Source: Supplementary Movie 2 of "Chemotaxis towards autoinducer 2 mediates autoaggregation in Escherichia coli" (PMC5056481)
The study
The authors load suspensions of Escherichia coli W3110 into small channels, film them by microscopy, and test how swimming, chemotaxis and a secreted signal molecule relate to cell-cell clumping. The strains are locked in the state that expresses the surface adhesin antigen 43, by a plasmid carrying Dam methyltransferase.

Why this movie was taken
It is one of the time-resolved recordings of strains in the channel; a wild-type recording is the comparison. Here the cells are ΔcheY: they lack CheY, the response regulator that makes flagellar motors switch direction, so they are motile but non-chemotactic. Single panel, phase contrast, ×10 objective, no fluorescent marker. Cells were grown at 37 °C, resuspended in fresh medium at OD600 0.5 and filmed at room temperature. One frame per 2 s for the first 20 min of observation; playback 7 frames per second. Many frames in the file appear to be repeats. The field is stated as about 1.2 × 0.72 mm (roughly 1 µm per pixel at full size). No clock or scale bar is visible.

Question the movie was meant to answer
How does the arrangement of ΔcheY cells in the channel change, if at all, over the recording, and how fast?

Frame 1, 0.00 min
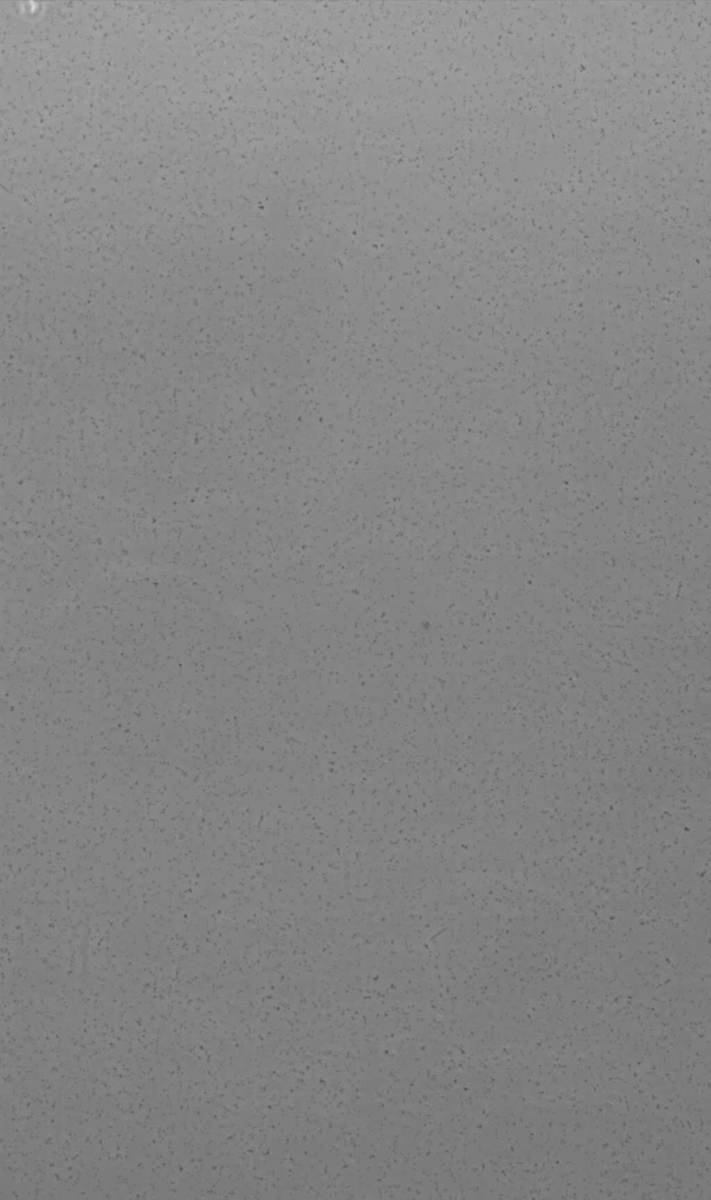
These E. coli carry two systems that together could build clumps: flagella, which bring cells into contact, and antigen 43, an outer-membrane autotransporter whose copies on neighbouring cells zip together and hold them after collision. Dam methylation keeps the agn43 promoter free of the repressor OxyR, so essentially every cell should be adhesive. In wild-type cells, receptors set the activity of the kinase CheA, and phosphorylated CheY makes the motors reverse, causing tumbles that let cells climb attractant gradients, including those of the secreted signal AI-2. Without CheY the motors turn only counterclockwise, so these cells swim smoothly and collide but cannot steer. The recording therefore asks what motility and adhesion achieve when cells cannot gather by chemotaxis.

At the start the population is essentially planktonic: thousands of small, phase-dark bodies, mostly single cells or pairs, lie scattered across the whole channel with no large clump or cell-depleted zone. The few darker spots and short strings may be small adhesive groups left from resuspension, dividing cells, or cells overlapping in depth; at ×10 these cannot be separated. One still frame cannot show swimming, so motility here rests on the genotype.

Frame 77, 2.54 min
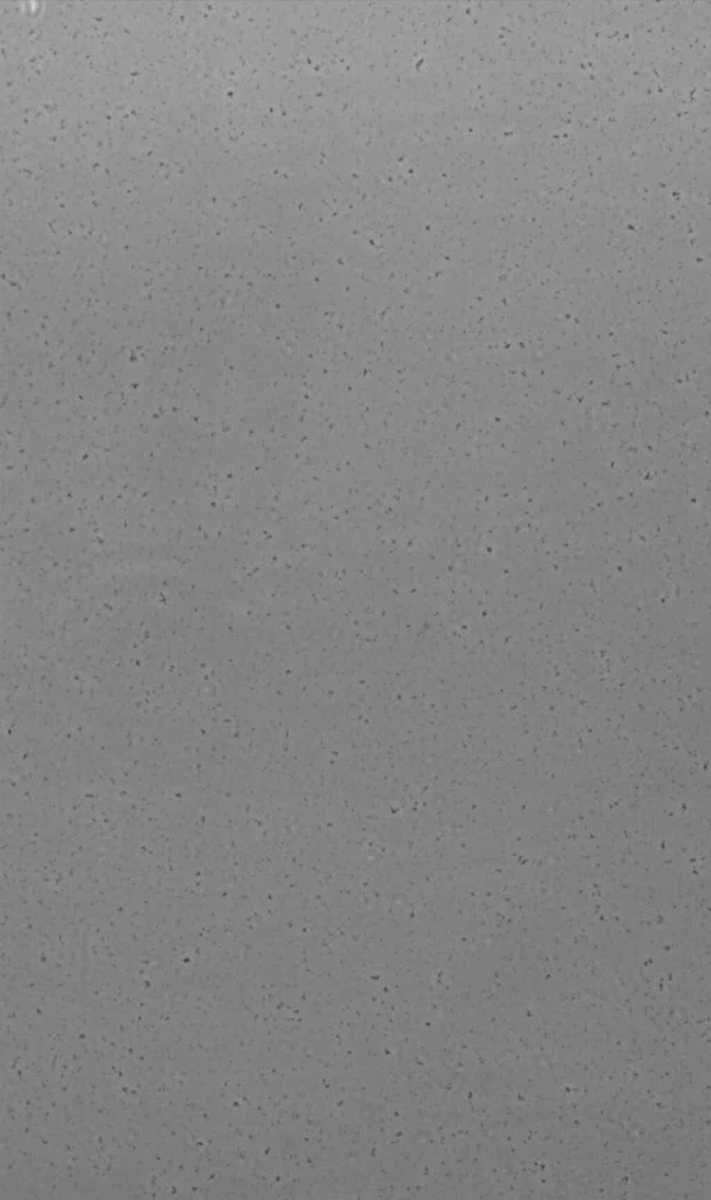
The cells are starting to join into small groups everywhere at once, as expected if random encounters between adhesive cells drive the clumping. Compact, darker bodies, apparently a few cells each, become steadily more numerous from the first half-minute on, while many single cells remain between them. They are spread across the whole field, with no dominant centre or broad cleared zone, so nothing here suggests directed gathering.

Probably smooth-swimming cells bump into neighbours and some contacts hold when antigen 43 zips together. At this density a swimmer should meet another cell within roughly tens of seconds, so minutes suffice without steering, whereas division is too slow to explain the change. Individual swimming tracks and the adhesin bonds cannot be seen. Settling into the focal plane could also make more dark bodies appear, and the apparent loss of faint single cells may partly reflect video smoothing.

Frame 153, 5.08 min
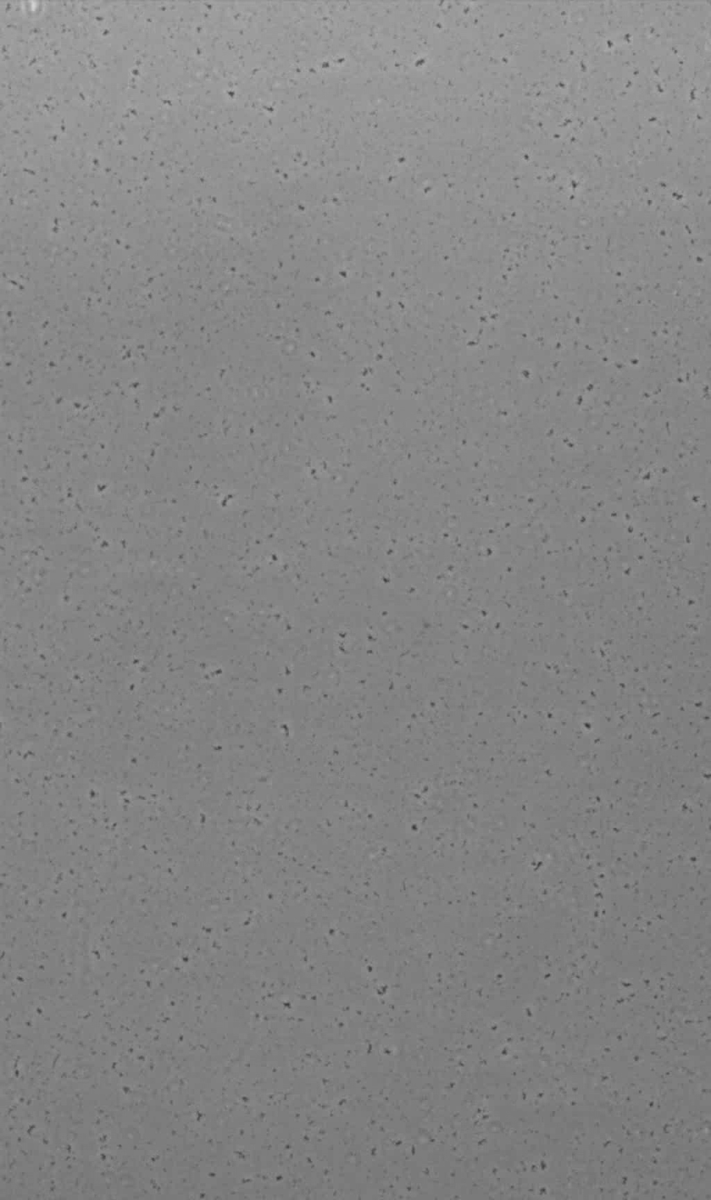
The cells keep aggregating by small, local additions: compact groups of a few cells are more numerous and somewhat larger than at 2.5 min, while single cells still fill the space between them. The change is gradual, with no sudden collapse into clumps. Several groups stay in the same place for about a minute or more while other dark bodies appear or disappear around them. Such persistence makes chance overlap of swimmers a poor explanation for those groups and fits cells held together by antigen 43, probably resting near the channel floor. The bodies that disappear could be groups swimming or drifting away, leaving focus or coming apart.

Growth remains scattered, and neighbouring groups often sit tens of micrometres apart without visibly drawing together. That is what chance collisions would give: without CheY, cells cannot bias their swimming toward a growing clump, so each group gains only what happens to hit it. Settling could still contribute to the rising number of dark bodies.

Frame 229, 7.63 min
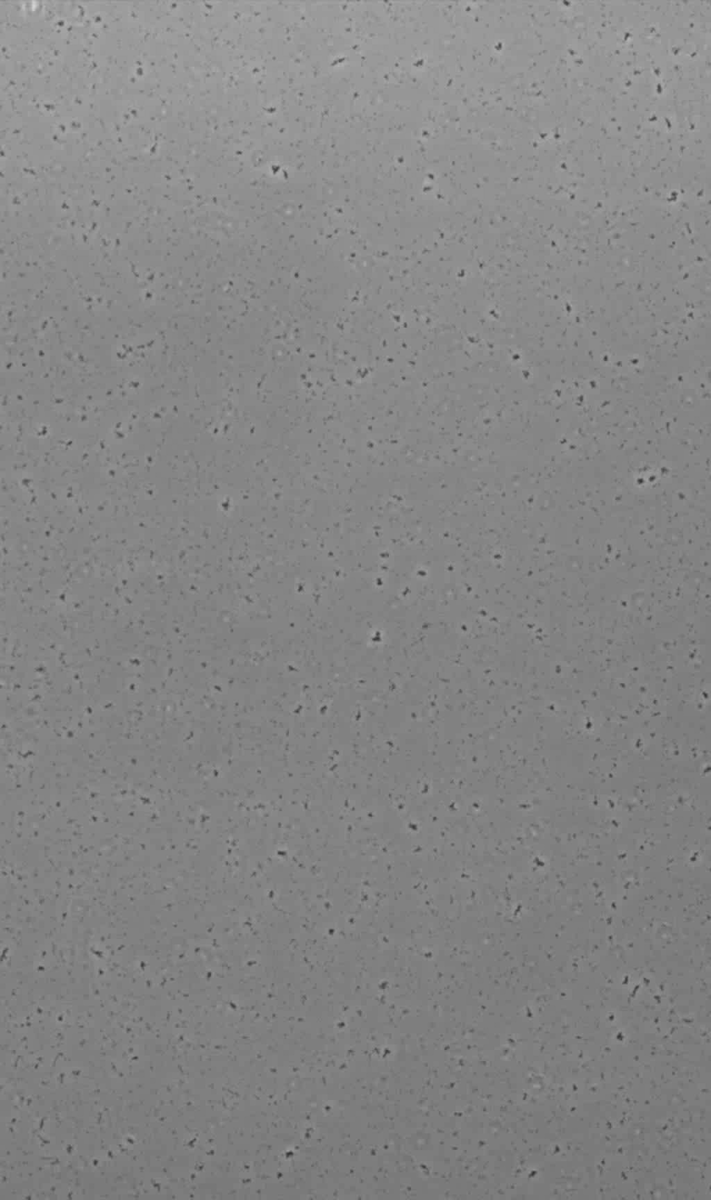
The cells still aggregate by local encounters, and one group now shows how. Near mid-field, a few separate small bodies at 5.1 min give way within half a minute to one elongated group, which becomes compact over the next minute. It then stays in place to 7.6 min without obvious further growth. Probably small groups collided, and antigen 43 held them while continued flagellar pushing and new contacts packed the cells closer. Its bright phase halo suggests a thicker body than a single cell, though focus also affects this.

Toward one side, three bodies come to lie within about 20 µm of each other by 7.6 min, so neighbouring groups can approach, qualifying my earlier note. Random swimming or drift is enough to explain this; steering need not be invoked.

Across the population, clumps covering at least 40 µm² rise from about 10 to 25, while other groups move or vanish. Single cells remain abundant, and no large clump or depleted zone forms. Smooth-swimming cells thus make small clusters whose growth is slow across the channel but steady, even where single groups gain nothing.

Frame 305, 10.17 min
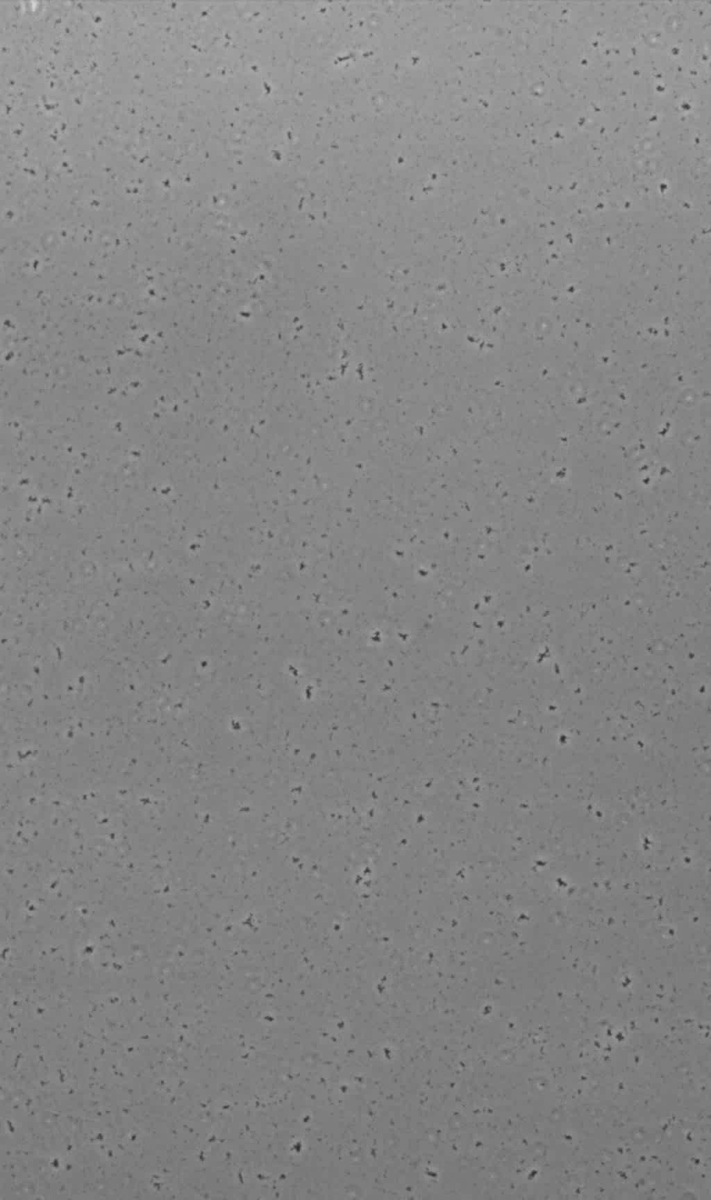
The cells keep building small aggregates, and several now look irregular or branched. That is what sticking on contact would give, if antigen 43 holds cells roughly where they meet and leaves little chance to rearrange. Just beyond the long-lived mid-field group, separate bodies present at 9.7 min give way to a branched cluster by 10.2 min. Another group, elongated at about 9 min, stays in place and looks more compact by the end, so some rearrangement probably follows capture.

The mid-field group itself barely grows over the whole interval, although a small body lies beside it at the end. A different group creeps about 10 µm after 8.5 min and then nearly stops, perhaps by settling or sticking to the floor. The three close neighbours noted at 7.6 min have not become one compact clump, so proximity alone does not ensure merging.

Single cells remain plentiful, without a dominant clump or depleted zone: aggregation continues slowly and locally, with no sign of collective gathering.

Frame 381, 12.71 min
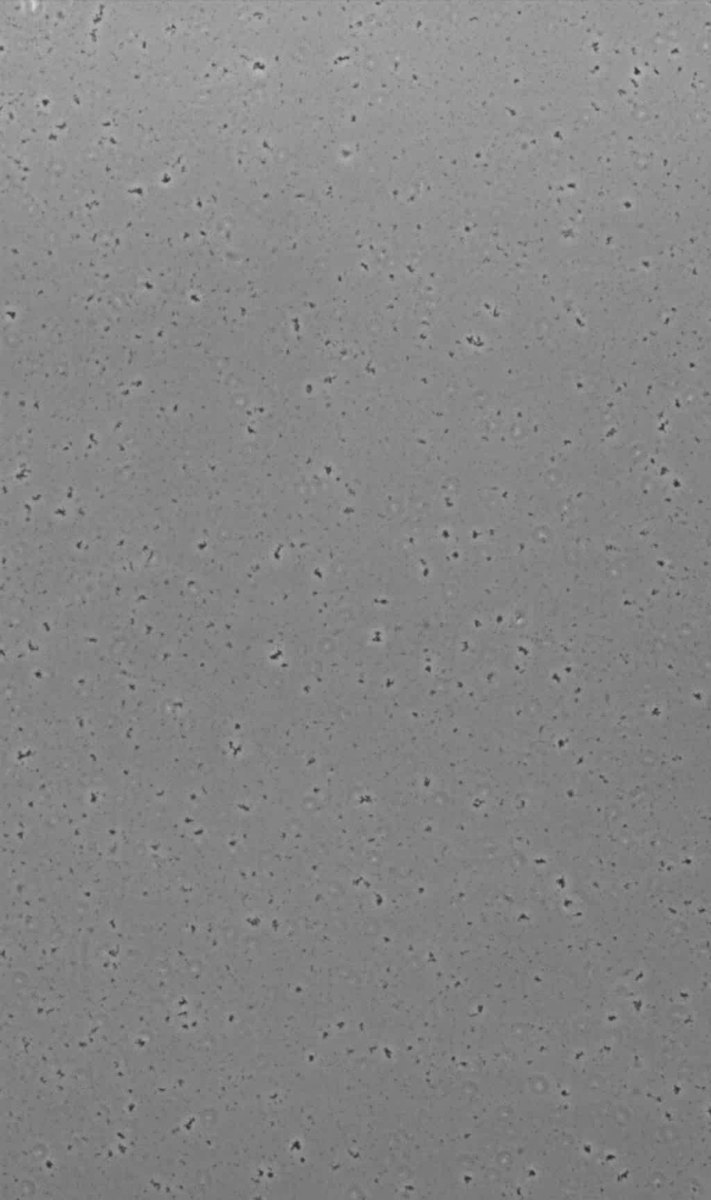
The cells are still aggregating in small steps, but their groups also prove mobile. Near the long-lived mid-field group, two neighbouring elongated groups at 10.2 min become one compact group within about half a minute. This group then creeps roughly 30 µm and looks irregular again at 12.7 min, so small clumps can merge and be carried along. Antigen 43 probably holds the contact, while leftover flagellar thrust or drift supplies the motion.

Another compact group, apparently the same one from about 11.4 min, shifts by around 50 µm in 25 s and ends as a pale, haloed body, probably because it left focus. This supports the earlier suggestion that some vanishing groups move away rather than fall apart, although identity between frames is not certain.

The mid-field group stays put without clear growth, and its small companion is gone, so proximity again did not ensure capture. Across the channel, many single cells remain and no dominant clump forms: mergers are sparse and local, consistent with unsteered encounters.

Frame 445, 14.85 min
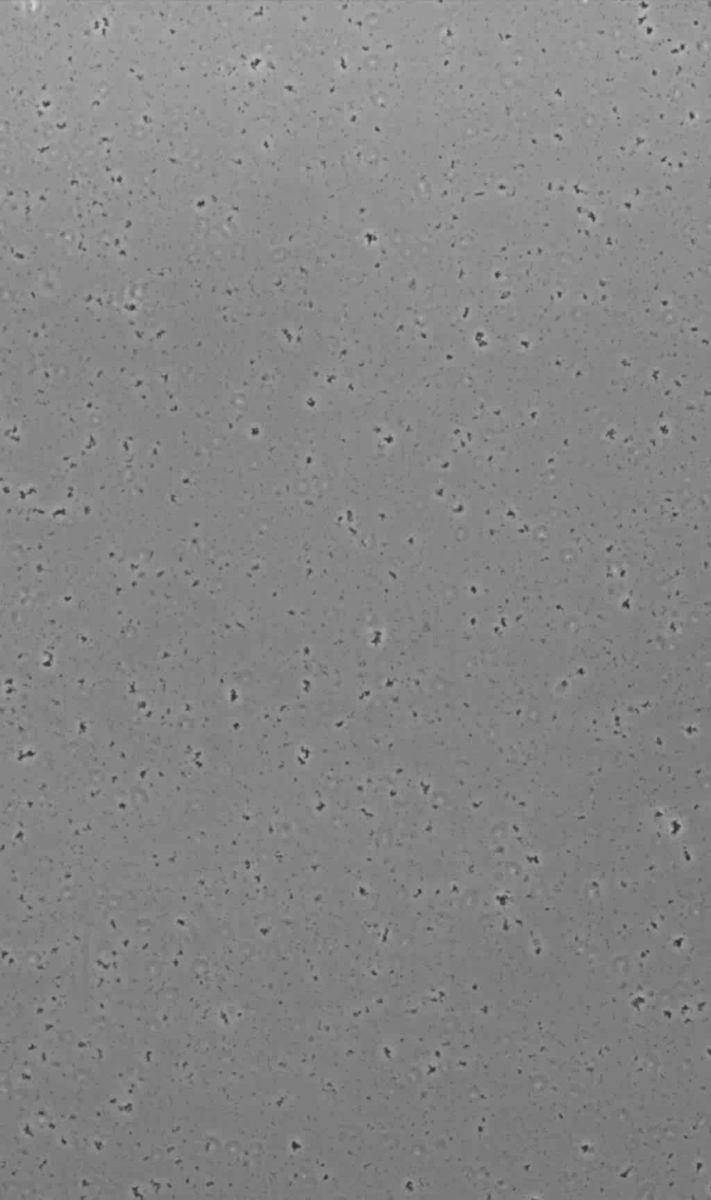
The cells are still clumping by local additions, and the long-lived mid-field group now seems to gain a little material: compact and two-lobed until about 14.5 min, it is longer and more irregular at 14.85 min. Below it, a small body present from about 13.8 min stays nearly in place and becomes a larger, branched group within a minute. Both fit passing cells or small clusters being caught and held, presumably by antigen 43, though reorientation or focus could alter their outlines.

The mobile group beside the mid-field one apparently wanders: it shifts roughly 30 µm, comes back, then moves about 50 µm another way before nearly stopping, if its identity is followed correctly. Reversal argues against steady drift alone; uncoordinated flagellar thrust from its cells, or variable flow, could do this. Elsewhere, nearby small bodies remain separate.

Single cells stay abundant and no dominant clump or depleted zone forms, so after almost 15 min unsteered encounters have still produced only small, scattered aggregates.

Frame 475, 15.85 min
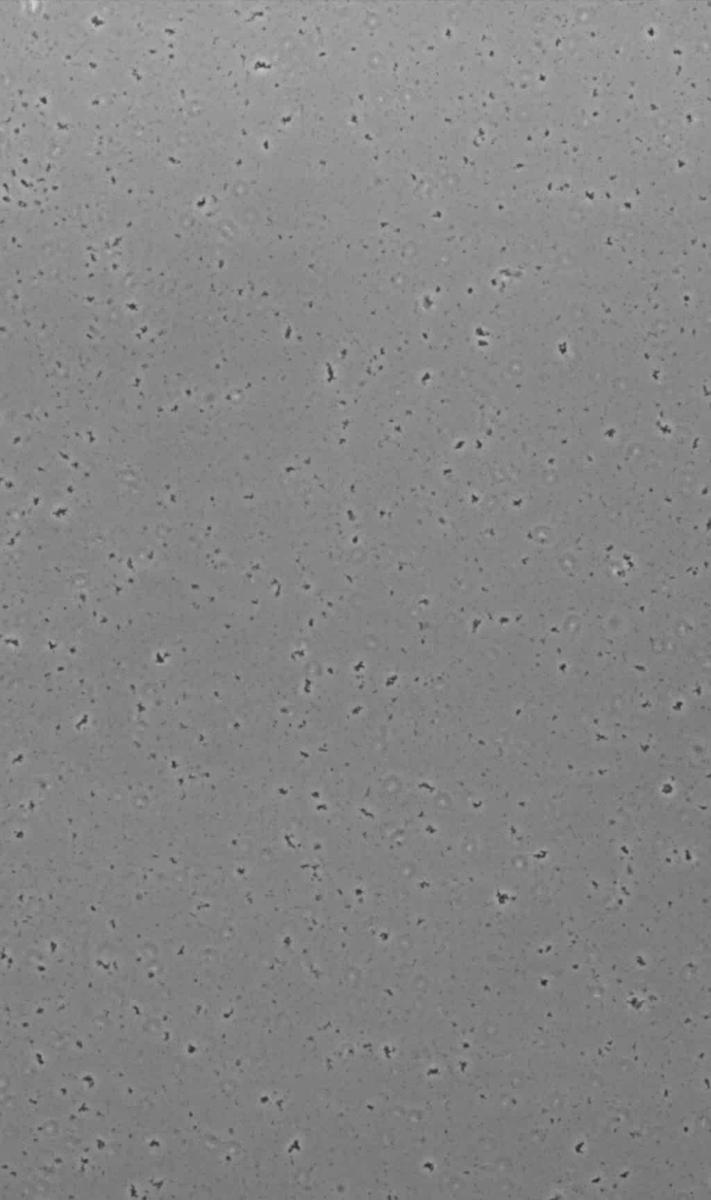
The cells' long-lived mid-field group now fails, while a small anchored group nearby makes a capture. About 4 s into this interval the mid-field group, in place for about 9 min, gives way to two bodies, soon after a pale, out-of-focus body had come up against it. One piece swings onto a small anchored group some 45 µm away, touches it for a few seconds and leaves; the other also moves off. Long-held contacts can therefore yield, probably to flagellar pull, though neither bonds nor flagella can be seen.

Near 15.8 min that small anchored group grows by about half within 4 s as a neighbouring body reaches it, so it is now the larger group at mid-field. Antigen 43 probably holds the addition, but a few seconds cannot show that it lasts. The branched group farther below keeps its place and becomes longer and wavy. Such groups are probably stuck to the channel floor.

A compact group wanders about 80 µm along an irregular path, and one of the largest groups, near the opposite side, moves about 40 µm and becomes compact. Different directions beside stationary groups argue against one bulk flow; uncoordinated flagella of trapped cells are a likely motor.

Single cells remain plentiful and no dominant clump forms.

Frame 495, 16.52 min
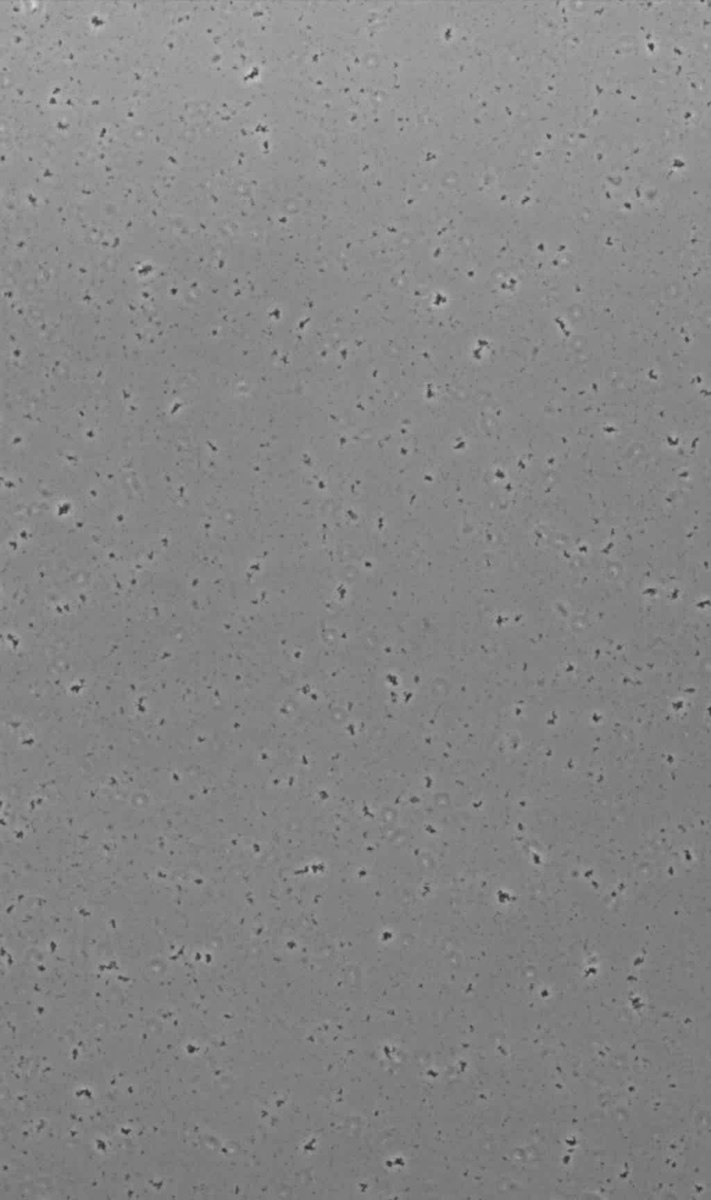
The cells' small groups keep encountering one another, and being close does not ensure capture. To one side of mid-field, two neighbouring bodies stay together for about 40 s while turning around each other: stacked, then end to end, then stacked again. They finish as one curved group only about 15 µm from where they began. Staying paired through that rotation suggests a real, possibly hinge-like bond, probably antigen 43, with trapped flagella supplying the torque, although flow could also turn them.

Nearby, another group stays fixed while a small body beside it leaves within seconds. Farther out, several bodies briefly line up as a string near 16.4 min but are separate again at 16.5 min, so that was a near miss, an overlap or a weak contact.

The mid-field group remains anchored without clear growth. Single cells are still abundant and no dominant clump or depleted zone forms, so local merging continues without collective gathering.

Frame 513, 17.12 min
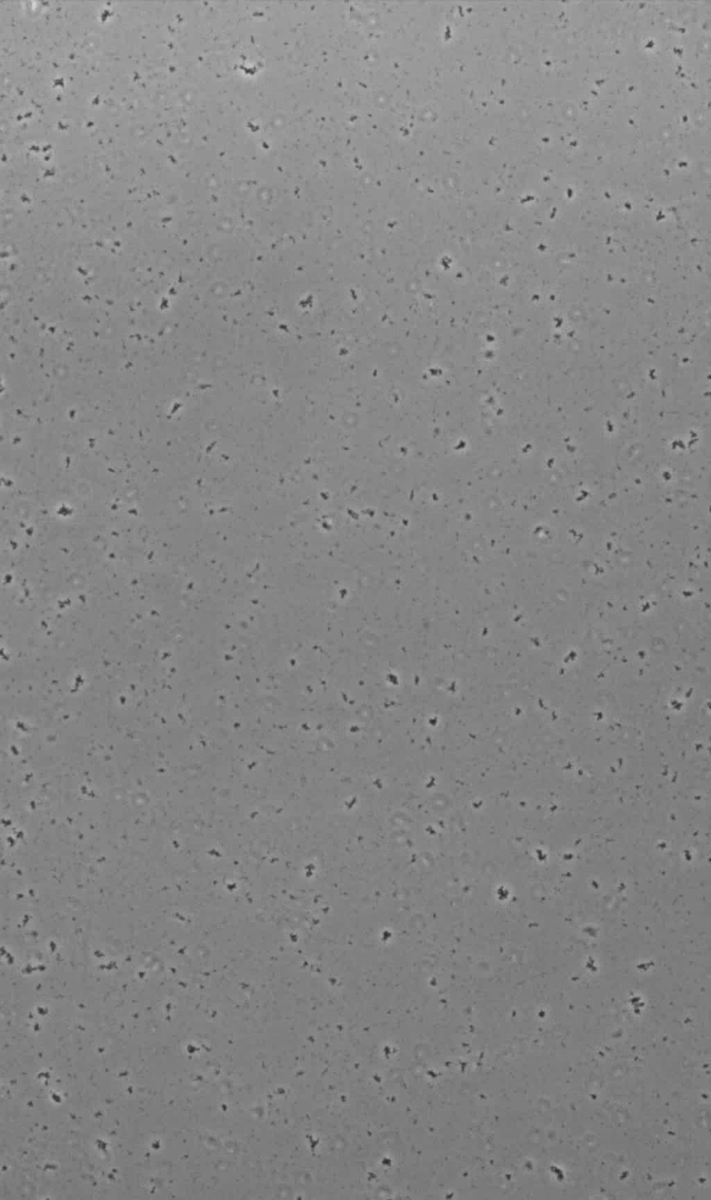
The cells' groups are still coming together and separating again, so many contacts look weak or short-lived. The curved group formed by the turning pair opens out during this interval: its two bodies swing from stacked to diagonal and back, ending about 15 µm apart with a visible gap. My earlier "one curved group" was therefore not a stable merger. The bond may be stretched, broken or just hidden at this resolution.

Toward the side, two bodies close a gap of about 20 µm within 12 s, but no comparable group remains in place six seconds later. Either antigen 43 did not hold the contact, or they only overlapped in depth.

One compact group beside the turning pair first jitters, then moves almost 40 µm, probably pushed by its cells' flagella, while a nearby group and the mid-field one stay anchored without clear growth. Single cells remain plentiful and the clumps scattered, with no collective gathering.

